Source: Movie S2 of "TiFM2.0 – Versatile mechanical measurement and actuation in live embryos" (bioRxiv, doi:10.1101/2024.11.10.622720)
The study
The authors build a tissue force microscope that inserts one or two soft, motor-driven cantilever probes vertically into living chicken and zebrafish embryos, to apply and measure forces while imaging the tissue.

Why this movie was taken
It combines two-probe stretching with cell-resolution live imaging. The tissue is the anterior neural plate area (epiblast) of a stage HH4 chicken embryo, Tg(CAG:memGFP), whose cell membranes carry GFP (bright in this greyscale image). It is a single wide-field fluorescence view, 200x magnification. Two probes (spring constant 0.2 N/m) inserted in the tissue are driven apart in opposite directions, towards the sides of the frame; motor voltage is raised in 5 V steps, eventually to 40 V, and then held for 1 hour. The movie covers about the first 4 min, imaged at 2 frames per second; the printed clock is minutes:seconds. The focus was adjusted at about 03:45. Scale bar 100 µm according to the movie legend (the related figure gives 50 µm for its own bar).

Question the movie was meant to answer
How, if at all, do the tissue and its individual cells respond while the epiblast is pulled between two probes?

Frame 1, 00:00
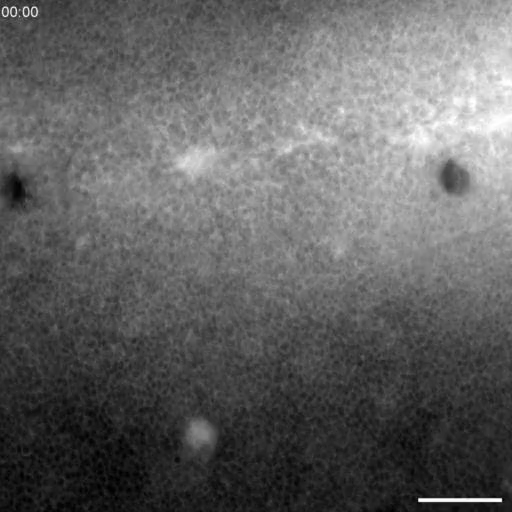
The living sheet here is the epiblast of a gastrulating chick embryo, in the region that will form the anterior neural plate. Its cells make a continuous epithelium. In such epithelia, cadherin junctions backed by contractile actomyosin join neighbours near the apical surface, and a basal lamina supports the cells from below. Load can therefore pass from cell to cell, while the sheet stays fluid enough over tens of minutes to hours to be reshaped by neighbour exchange, division and ingression. Pulling between two probes asks how this material takes up an imposed stretch: by cell elongation, by rearrangement, by sliding as a whole, or by tearing.

At the start the sheet is intact. MemGFP outlines a fine mosaic of small, tightly packed cells with no obvious common elongation between the probes and no gaps, apart from the two dark sites where the probes pierce it. Tissue closely surrounds both sites, so force should transfer to neighbouring cells, although insertion has probably already strained or damaged some locally. The brighter oblique band is probably thicker or folded tissue, or underlying cells, because wide-field imaging sums light through depth; it need not mean more membrane per cell. Resting tension cannot be read from one frame.

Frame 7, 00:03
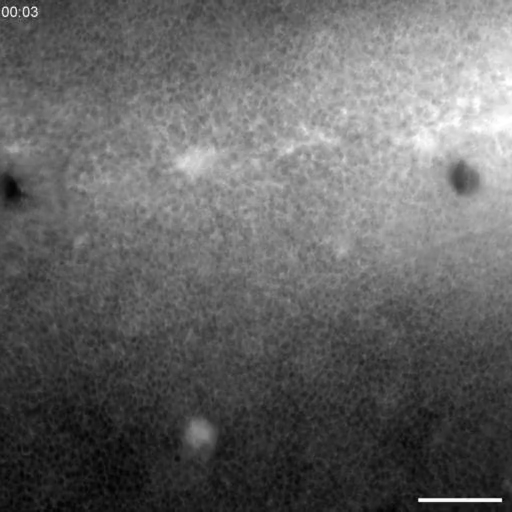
The epiblast takes its first pull as a near-instant, graded stretch. It sits still for the first couple of seconds, then within about one frame the probes separate by roughly 3% of their spacing, with the probe beside the bright band moving further. Tissue near that probe follows it by only about half as much, and marks farther inward shift by just a few micrometres (taking the bar as the legend's 100 µm). The middle of the sheet is nearly still because it is pulled equally both ways; it still lengthens by about 2%. Tissue on either side, including the bright body well off the axis, moves about 1 µm toward the pulling axis, so the sheet narrows across the pull as it lengthens. Cells are therefore passing load to their neighbours, with the steepest strain near the probes, rather than the sheet sliding as a whole.

Half a second is too short for neighbour exchange or division, so the tissue is probably deforming passively, through small changes in cell shape resisted by cortical actomyosin, junctions and basal lamina. The memGFP mosaic stays continuous, and a few percent of strain is too little to show as elongation of individual cells. No tear has opened, though slight slippage at the probe faces cannot be excluded. Whether the stretch is elastic would need unloading to show.

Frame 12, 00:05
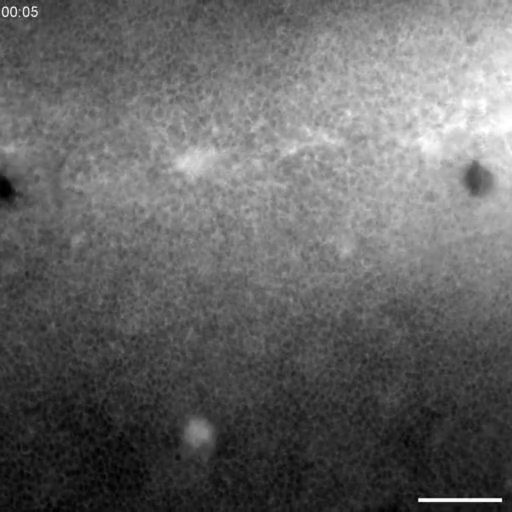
The epiblast holds its first stretch for about two seconds with little or no visible creep, then takes a second pull within half a second. These soft probes settle where cantilever and tissue forces balance, so this steadiness suggests the sheet resists the load without yielding quickly; slower viscous flow could still be too small to see.

The new step adds roughly 4% to the probe spacing, again mostly at the probe beside the bright band. Bright tissue next to that probe follows by about half as far and cells farther in by about a quarter, while the middle barely moves. Tissue on both sides again draws in toward the axis by about 1.5 µm. Cells thus still share load across intact junctions, with the steepest strain beside the probe, probably taken up by changing shape.

A small spot just inward of this probe, where the tissue was already faintly dark before loading, becomes darker. It could be local thinning, an incipient gap between cells or a focus change, and only persistence or growth would indicate damage. Elsewhere the memGFP mosaic remains continuous, with no resolvable neighbour exchange.

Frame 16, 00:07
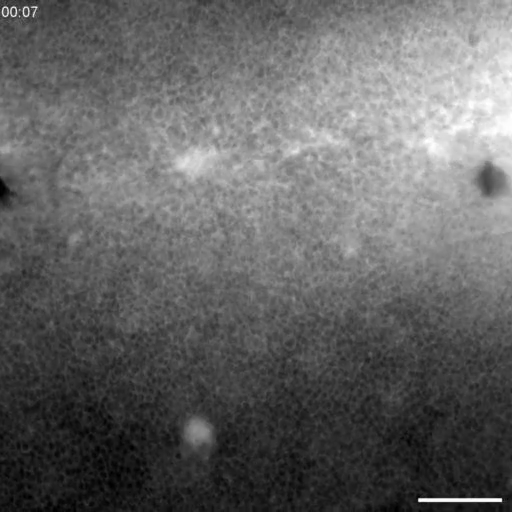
The epiblast holds its stretch for about one and a half seconds, during which the more mobile probe and the tissue beside it still edge outward by about 1 µm, a first hint of creep. It then takes a third pull within half a second. This adds nearly 4% to the probe spacing, bringing the total to roughly 12%. Bright tissue beside the more mobile probe follows it by a little over half, a mark farther in by about a third, and the midline between the probes stays nearly still. Three similar steps without sudden slackening suggest that junctions and cortex still carry load between cells. At the other probe, nearby tissue moves outward by almost as much as the probe itself, so strain is probably less concentrated there.

The tissue between the marks is now about 7% longer along the pull and 3% narrower across it, so it narrows by a little under half as much as it lengthens. The small dark spot inward of the mobile probe persists through the hold but is lost after the pull, replaced by faint fine streaks. This weakens the idea of a growing tear; a local shift in tissue height or focus could explain it. The memGFP mosaic remains continuous, with no clear neighbour exchange or cell elongation.

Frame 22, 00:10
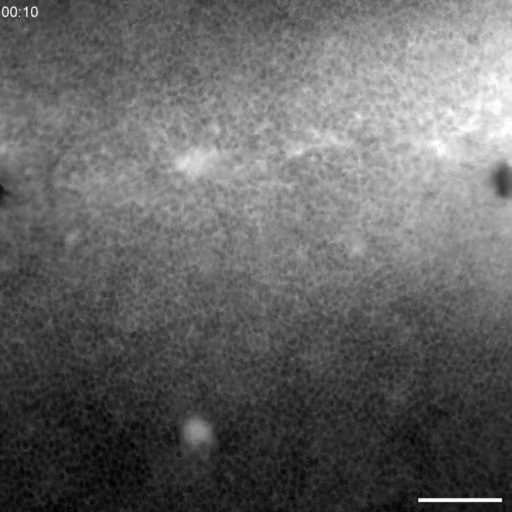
Under the third load the epiblast does not simply hold: over about two and a half seconds the more mobile probe and nearby tissue drift outward by 1–2 µm, roughly a seventh of the preceding step. A fourth pull then comes within half a second. The probe spacing grows by roughly another 4%, bringing the total to about 17%, though both probes are now partly leaving the field, so this is approximate. Bright tissue beside the more mobile probe follows it by a little over half, a mark below the axis by about a third and a streak nearer the middle by about a quarter. The off-axis body moves about 1 µm toward the axis.

A fast step followed by slow give is what a viscoelastic sheet would do. In the early chick epiblast, single junctions pulled with optical tweezers also respond viscoelastically, with relaxation times under a second (PMC7033729). Settling of the motors or of the probe contacts could add to it here.

Small groups of cells along the axis are now about 10% longer and 5% narrower than at the start, and keep the same neighbours, so cells are stretching with the sheet rather than slipping past each other. The fine streaks inward of the mobile probe give way to a dusky patch, while membranes in the bright band sharpen, which probably reflects a change in tissue height rather than tearing.

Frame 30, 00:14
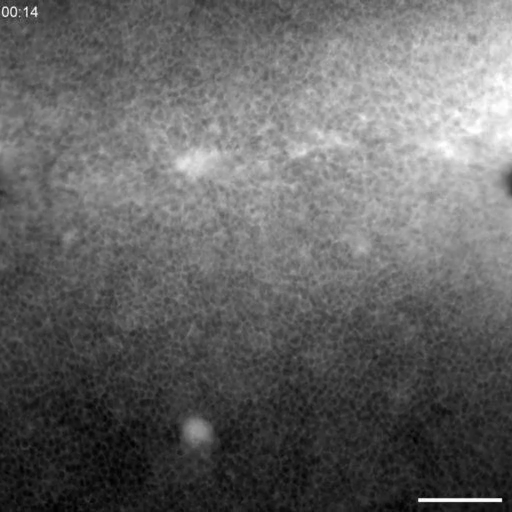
The epiblast carries the fourth load for about three and a half seconds, the longest pause so far, and creeps visibly during it. Tissue beside the more mobile probe drifts outward by about 2 µm, a fifth of the last step, and the tissue between the flanking marks lengthens by another 0.5%. It then yields to a fifth pull within half a second. The response is again graded. Bright tissue beside the more mobile probe follows it by roughly two-thirds, a mark farther in by about a third and the streak nearer the middle by a little less. Near the other probe, cells shift about 3 µm the opposite way, and the off-axis body moves 1–2 µm toward the axis. Total probe separation can no longer be read reliably because both probes are leaving the field.

Bright tissue follows the probe somewhat more closely than in earlier steps, which argues against gross slippage and may mean that strain is spreading inward, though a single step cannot establish this. Junctions, cortex and basal lamina probably still share the load, and the slow give between pulls probably includes viscous slippage within them. Membranes near both probes soften after the pull, probably because the sheet changes height there. No tear or neighbour exchange is visible; the memGFP pattern lengthens along the pull together with the sheet.

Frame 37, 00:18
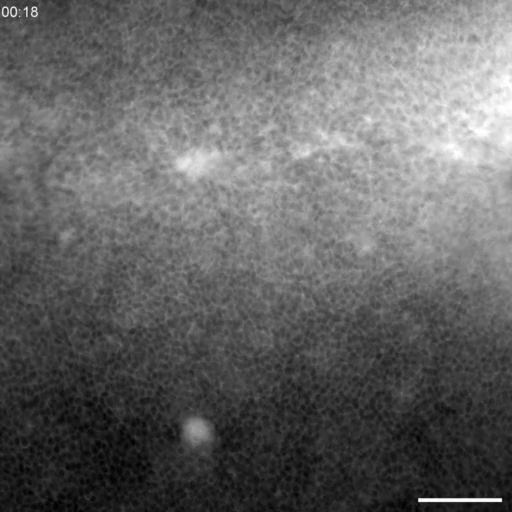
The epiblast bears the fifth load for about three seconds, again creeping slightly: tissue toward the more mobile probe moves out by 1–2 µm before the next pull. It then stretches again within half a second. Both probes have now essentially left the field, so tissue landmarks must serve as the strain gauge. Bright tissue toward the more mobile probe shifts outward most, a mark farther in by about half as much, and the streak nearer the middle by a bit less. A mark on the opposite side moves about 3–4 µm the other way, and the off-axis body moves 1–2 µm toward the axis. Cells between the marks on either side thus gain roughly 2–3% strain, which shows that stretch reaches well into the sheet rather than being confined to the probe margins. Across the pull the same tissue narrows by about another 1%.

Junctions and actomyosin cortex are probably still transmitting load, with no sudden slackening in view, although slippage at the probes can no longer be checked. Membranes in the bright band regain sharpness after this pull, favouring changing tissue height over damage as the cause of the earlier softening. No tear or neighbour exchange is resolvable.

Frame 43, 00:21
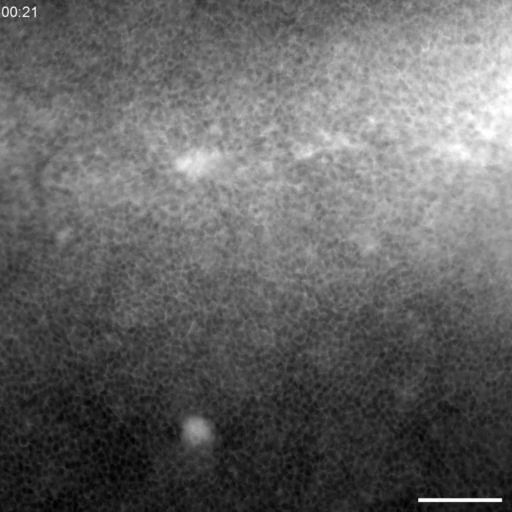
The epiblast holds the sixth load for about two seconds without measurable creep, then stretches again within roughly half a second. This time the movement itself is caught: membranes near both probes smear briefly along the pulling axis while those in the middle stay crisp, so cells at the flanks move fastest in opposite directions around a nearly still centre. Some of the softening I attributed to tissue height just after the fifth pull may likewise have been motion blur.

Once settled, tissue toward the more mobile probe has again shifted most, the mark farther in by a bit over half as much and the streak nearer the middle by less. The opposite mark has moved slightly outward, adding roughly 2–3% strain between the marks. This is similar to the previous step, so the sheet shows no obvious stiffening or yielding. Small shape changes spread over many cells, with junctions still holding, probably absorb the stretch. The memGFP mosaic remains continuous, without visible tearing or neighbour exchange.

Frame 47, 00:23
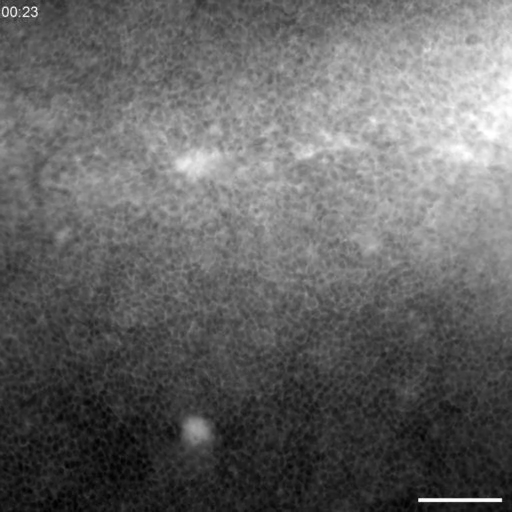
The epiblast holds the seventh load for about one and a half seconds without measurable creep, then begins to give again within the last half second, apparently to an eighth pull. Tissue beside each probe's path shifts outward by about 2 µm, in opposite directions, while the streak near the middle moves less. The tissue between the flanking marks lengthens by about 1%, less than half of what each recent step added. This need not mean stiffening: membranes toward both flanks look softened, as if still moving, so the step may be incomplete, or the motors may have advanced less.

All the steps together have now made the tissue between the marks about 20% longer along the pull and 8% narrower across it. Groups of only one to three cells along the axis have stretched by the same amounts, and their memGFP patterns remain recognisable with the same neighbours. Cells therefore take up the imposed stretch by changing shape, without rearranging; well off the axis they lengthen by only about 5–10%. The still centre is stretched too, by 15–20%, because it is pulled both ways. The cortex, junctions and basal lamina probably resist this change. Motion is more even on the two sides in this step, but the settled position is needed to confirm it. No tear is resolvable.

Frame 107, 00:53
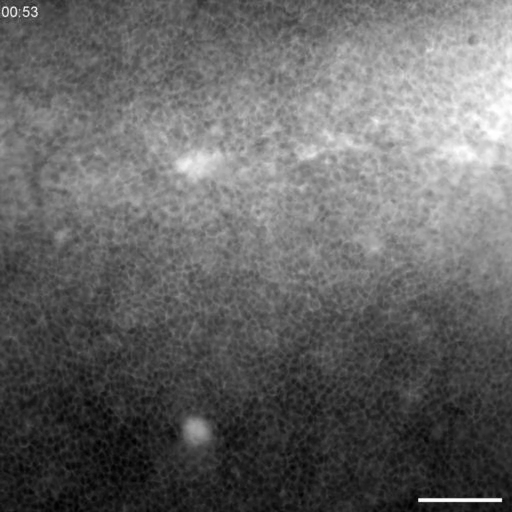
The epiblast now passes from repeated pulls into a sustained stretch. Eight inferred 5 V steps would bring the motors to 40 V, so this is probably the start of the long hold, and no further jump is evident. Over 30 seconds tissue toward the more mobile probe drifts outward by roughly 3–4 µm and the opposite mark by less than 1 µm, while the middle and the off-axis body move only about 1 µm. The tissue between the flanking marks lengthens by a little over 1%.

Only a small part of this comes in the first half second, as the eighth step finishes. The rest accrues gradually, so the sheet is creeping, as it did more briefly between the earlier pulls. Drift is again larger toward the more mobile probe, so the more even motion of the last step was not a lasting change.

Such creep would fit viscoelastic relaxation as actomyosin and junctional links turn over, but neither is visible here, and slow settling of the motors or probe contacts would look similar. The memGFP mosaic stays continuous. Groups of cells keep their neighbours and their stretched shapes, so the sheet bears the load without failing in view.

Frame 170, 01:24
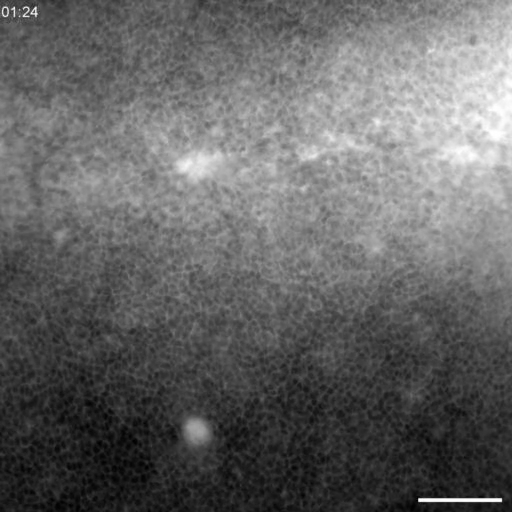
The epiblast creeps more slowly under the sustained load. Over these 30 seconds tissue toward the more mobile probe moves out by about 2 µm and the opposite side by about 1 µm, while the off-axis body stays within about 1 µm. That is roughly 0.7% more strain, small but consistent across the whole strip, and less than the 1% or so of the previous half minute. No jump interrupts it, which supports the idea that stepping has ended and the hold is under way.

This slowing fits a viscoelastic sheet approaching balance with the soft probes, with cortex, junctions and basal lamina probably carrying the remaining load. The curved dark band in the tissue near the less mobile probe was already faintly there before loading and has been carried outward with the surrounding cells. It neither widens nor lengthens clearly, so it looks more like a shallow fold or depression than a spreading tear. The memGFP mosaic remains continuous, without resolvable neighbour exchange.

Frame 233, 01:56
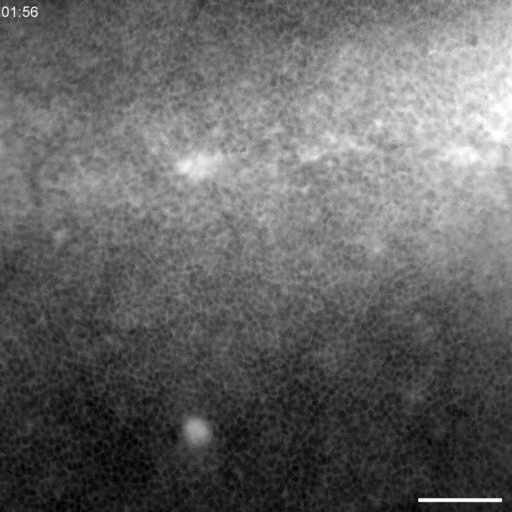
The epiblast keeps creeping very slowly under the held load. Over about 32 seconds tissue toward the more mobile probe edges outward by roughly 1.5–2 µm and the opposite mark by about 1 µm or less. The streak shifts with the more mobile side by about 1.5 µm, while the off-axis body stays put. The extra strain is about 0.5%, a little less than in the previous half minute. There is no sudden jump, so the sheet has neither slipped nor yielded in view; it simply lengthens at a falling rate.

Such a slow tail would fit gradual remodelling of cortex and junctions after the fast, mostly passive stretch, though slow relaxation at the probe contacts or motors could look the same. The curved dark band near the less mobile probe is neither wider nor darker, so a fold remains likelier than a tear. Cells still form a continuous memGFP mosaic, without resolvable neighbour exchange.

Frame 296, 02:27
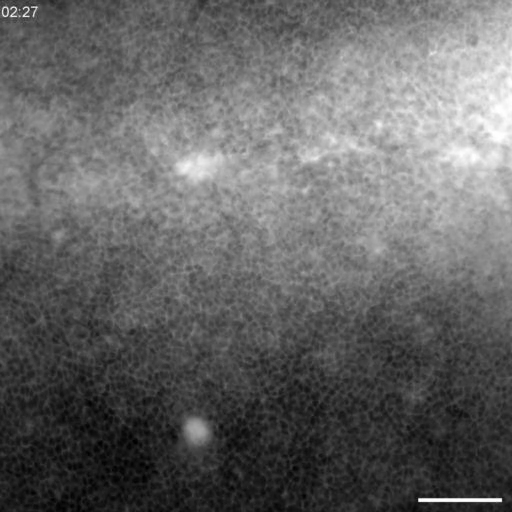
The epiblast has not stopped: it goes on creeping at nearly the rate of the previous half minute. The mark toward the less mobile probe moves outward by about 1.3 µm and the other flank by about 0.5 µm, and the strip between them gains roughly 0.4% in length while narrowing by about 0.3%. This is slow enough to pass for standstill by eye, but all along the strip tissue lengthens in the same sense. The sheet is therefore still approaching balance with the soft probes, and the flow is spread through the tissue rather than localised at one weak place.

In the darker tissue off the pulling axis, where memGFP outlines are clearest, recognisable groups of cells keep much the same shapes and arrangement throughout. The creep therefore does not appear to involve rapid neighbour exchange. Actomyosin and junctional proteins may be turning over while bearing load, but membrane label cannot show this. The curved dark band near the less mobile probe does not widen, again favouring a fold or depression over a spreading tear.

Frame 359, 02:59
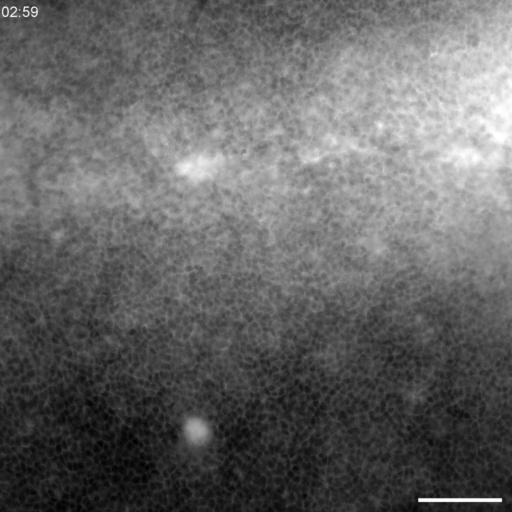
The epiblast still lengthens very slowly under the sustained load. Over 32 seconds the flanking marks separate by about another 1.5 µm, most of it toward the more mobile probe, which adds roughly 0.4% strain. The streak drifts about 1 µm that way and the off-axis body stays within about 1 µm. The rate is little changed from the half minute before and less than half of that at the start of the hold, so tissue and soft probes are nearing force balance but have not reached it. The strip also narrows by a further 0.3–0.5%, as expected if the same stretch is continuing.

In the darker tissue off the pulling axis, the same groups of cells keep their neighbours. Cells there are neither exchanging places nor visibly dividing on this timescale; whether their junctions and cortex are remodelling cannot be told from a membrane label. Outlines soften slightly in the brighter tissue, probably through focus drift, and the curved dark band does not widen, so there is still no sign of tearing.

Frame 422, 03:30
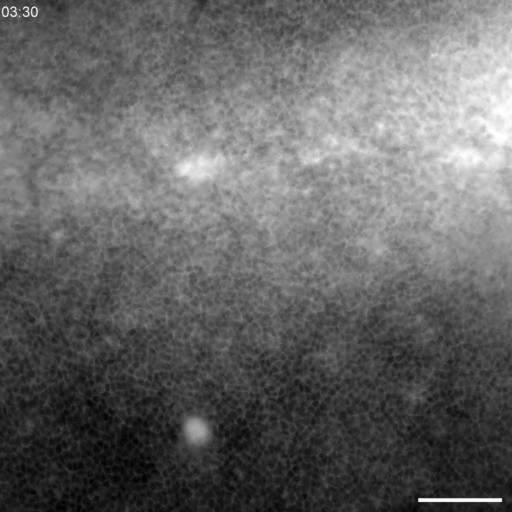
Creep in the stretched epiblast now fades almost to nothing. Flanking marks, the streak and the off-axis body keep their positions to within about 1 µm, and the strip between the marks gains less than 0.2%, under half of what it gained in the previous half minute. Tissue and probes have thus come close to force balance about three minutes after the last pull. Nor do the flanking marks move back inward, so cells show no net contraction strong enough to shorten the sheet against the soft probes. Actomyosin could still be raising tension without visible movement, since memGFP reports shape and position rather than force.

In the darker off-axis tissue, recognisable groups of cells keep their neighbours and shapes, with no resolvable exchange or division. Their outlines blur slightly, most likely through slow focus drift, which limits how small a shape change could be detected. The curved dark band near the less mobile probe does not widen. By now the sheet behaves mainly like a solid holding its load; slower remodelling during the hour-long hold remains possible.

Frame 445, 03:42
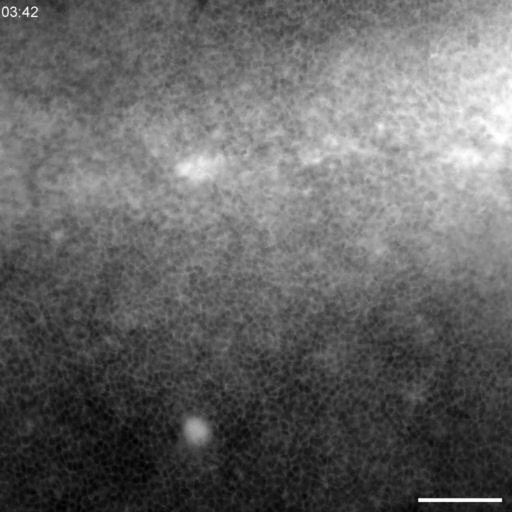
The stretched epiblast did not visibly change over these 12 seconds: the flanking marks, the streak and the off-axis body all stay within about 1 µm of where they were. The sheet neither creeps measurably nor pulls back against the probes, so over this span it behaves like a solid near force balance. The interval is too short to exclude flow that would matter over the hour-long hold.

Groups of cells in the darker off-axis tissue keep the same neighbours and shapes, and membranes are no sharper or softer than before. The curved dark band does not widen, so there is still no sign that junctions are failing. MemGFP cannot show whether actomyosin and cadherin links are turning over under the load.

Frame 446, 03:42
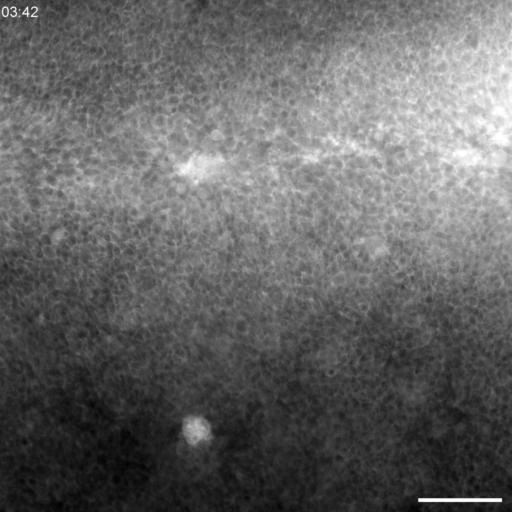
The epiblast has not changed mechanically here. The flanking marks, streak and off-axis body keep their positions, and the sudden gain in detail fits the focus adjustment. Refocusing brings up many closely packed, rounded to polygonal memGFP outlines along the pulling axis, while the off-axis tissue blurs. The stretched strip therefore probably lies at a different height from its surroundings. The same cell pattern can still be matched across the refocus, so this is probably another level of largely the same cells rather than a different tissue layer.

Cells along the axis form a continuous mosaic, and at this level they show no obvious common elongation. That does not mean they are unstretched: the tissue they sit in is about 24% longer along the pull and 9–10% narrower across it than at the start, and before the refocus their outlines had lengthened with it. No unloaded view at this level exists for comparison, and cell shape may differ along the apical–basal axis. Outlines now run through the curved dark band near the less mobile probe, further weakening the idea of a tear. The off-axis body looks lobed, probably a clump of cells outside the epithelial plane.

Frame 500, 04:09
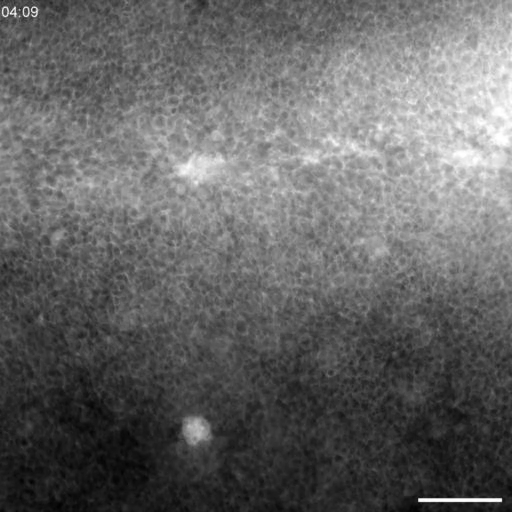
The stretched epiblast holds still under load, and with cells along the axis now in focus, that stillness can be checked cell by cell. Over 27 seconds, recognisable memGFP outlines there keep their neighbours and rounded-to-polygonal shapes, and the flanking marks and off-axis body stay within about 1 µm. Any added strain is within measurement error, so neither rapid neighbour exchange nor progressive elongation is hidden behind the steady marks. Slight changes in sharpness without sideways movement are probably small focus shifts.

A few larger, rounder outlines persist without dividing; they may be cells rounded for mitosis, but the interval is too short to tell.

Over these four minutes, then, the sheet took up the pull quickly, with strain shared across junctions and cells lengthening with the tissue while it narrowed across the pull. It then crept at a falling rate for about three minutes and settled without a visible tear. Probably cortex, junctions and basal lamina now balance the probes. Whether cells later relax this stress by rearranging, dividing or remodelling junctions needs the rest of the hour-long hold, and unloading would be needed to show how much stretch is elastic.

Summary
The chick epiblast behaved as a coherent sheet that stretches fast, creeps at a falling rate and then holds. From 00:03 to about 00:23 it took roughly eight stepwise pulls, each within about half a second, the last less than half as large. In several pauses it crept outward by 1–2 µm. Tissue between the flanking marks was about 11% longer by 00:10, 22% by 00:53 and 24% by 02:59, and then almost unchanged to 04:09. Across the pull it narrowed by 8% during the steps and 9–10% by the end, so its area grew by roughly 12%. Motion was near zero around the middle bright patch only because it was pulled both ways; cells there were stretched too. No tear was seen.

In other epithelia, cadherin junctions and actomyosin cortex, supported by basal lamina, carry such loads, and early chick epiblast junctions respond viscoelastically when pulled (PMC7033729). Similar relaxation probably allows the creep here, though settling of motors or probe contacts could add to it. MemGFP shows membranes, not force or molecular turnover.

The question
The movie answers this for the first four minutes. Comparing 00:00, 00:10 and 00:53 shows rapid stretching of a continuous sheet; 02:59 to 04:09 shows it held almost still. Cells respond by changing shape. Between 00:00 and 00:23, groups of one to three cells along the axis lengthen by about 20% and narrow by 5–10%, like the sheet, and keep the same neighbours; far off the axis they lengthen by only 5–10%. During the hold I saw no neighbour exchange or division. Single-cell shapes are harder to measure, because outlines are blurred before the refocus near 03:42 and the plane afterwards has no unloaded reference. Force, elastic recoil and hour-scale remodelling are not shown.

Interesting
1. The sheet narrows across the pull by about 0.4 of its lengthening, with tissue on both sides converging on the axis at each main step. This suggests in-plane Poisson-like coupling, which limits area gain; cells may become flatter to supply the rest. I am fairly sure of the motion, less of the height change. Tracking cells in three dimensions would test it.

2. Stretch spreads well off the axis: about 10% in tissue far on the darker side and 17% on the other, against 24% between the probes. The off-axis body looks still along the pull only because it lies near the neutral line, and it moves toward the axis by about 10 µm. Junctions or basal lamina may distribute load broadly. Strain maps before and after weakening cadherin or digesting the lamina would help.

3. Outlines along the axis look large and round at 04:09 despite the stretch. They could be mitotic cells, or another level of cells that are elongated elsewhere along their height. I am unsure. Confocal stacks before and after loading, with mitotic and apical markers, would distinguish these.

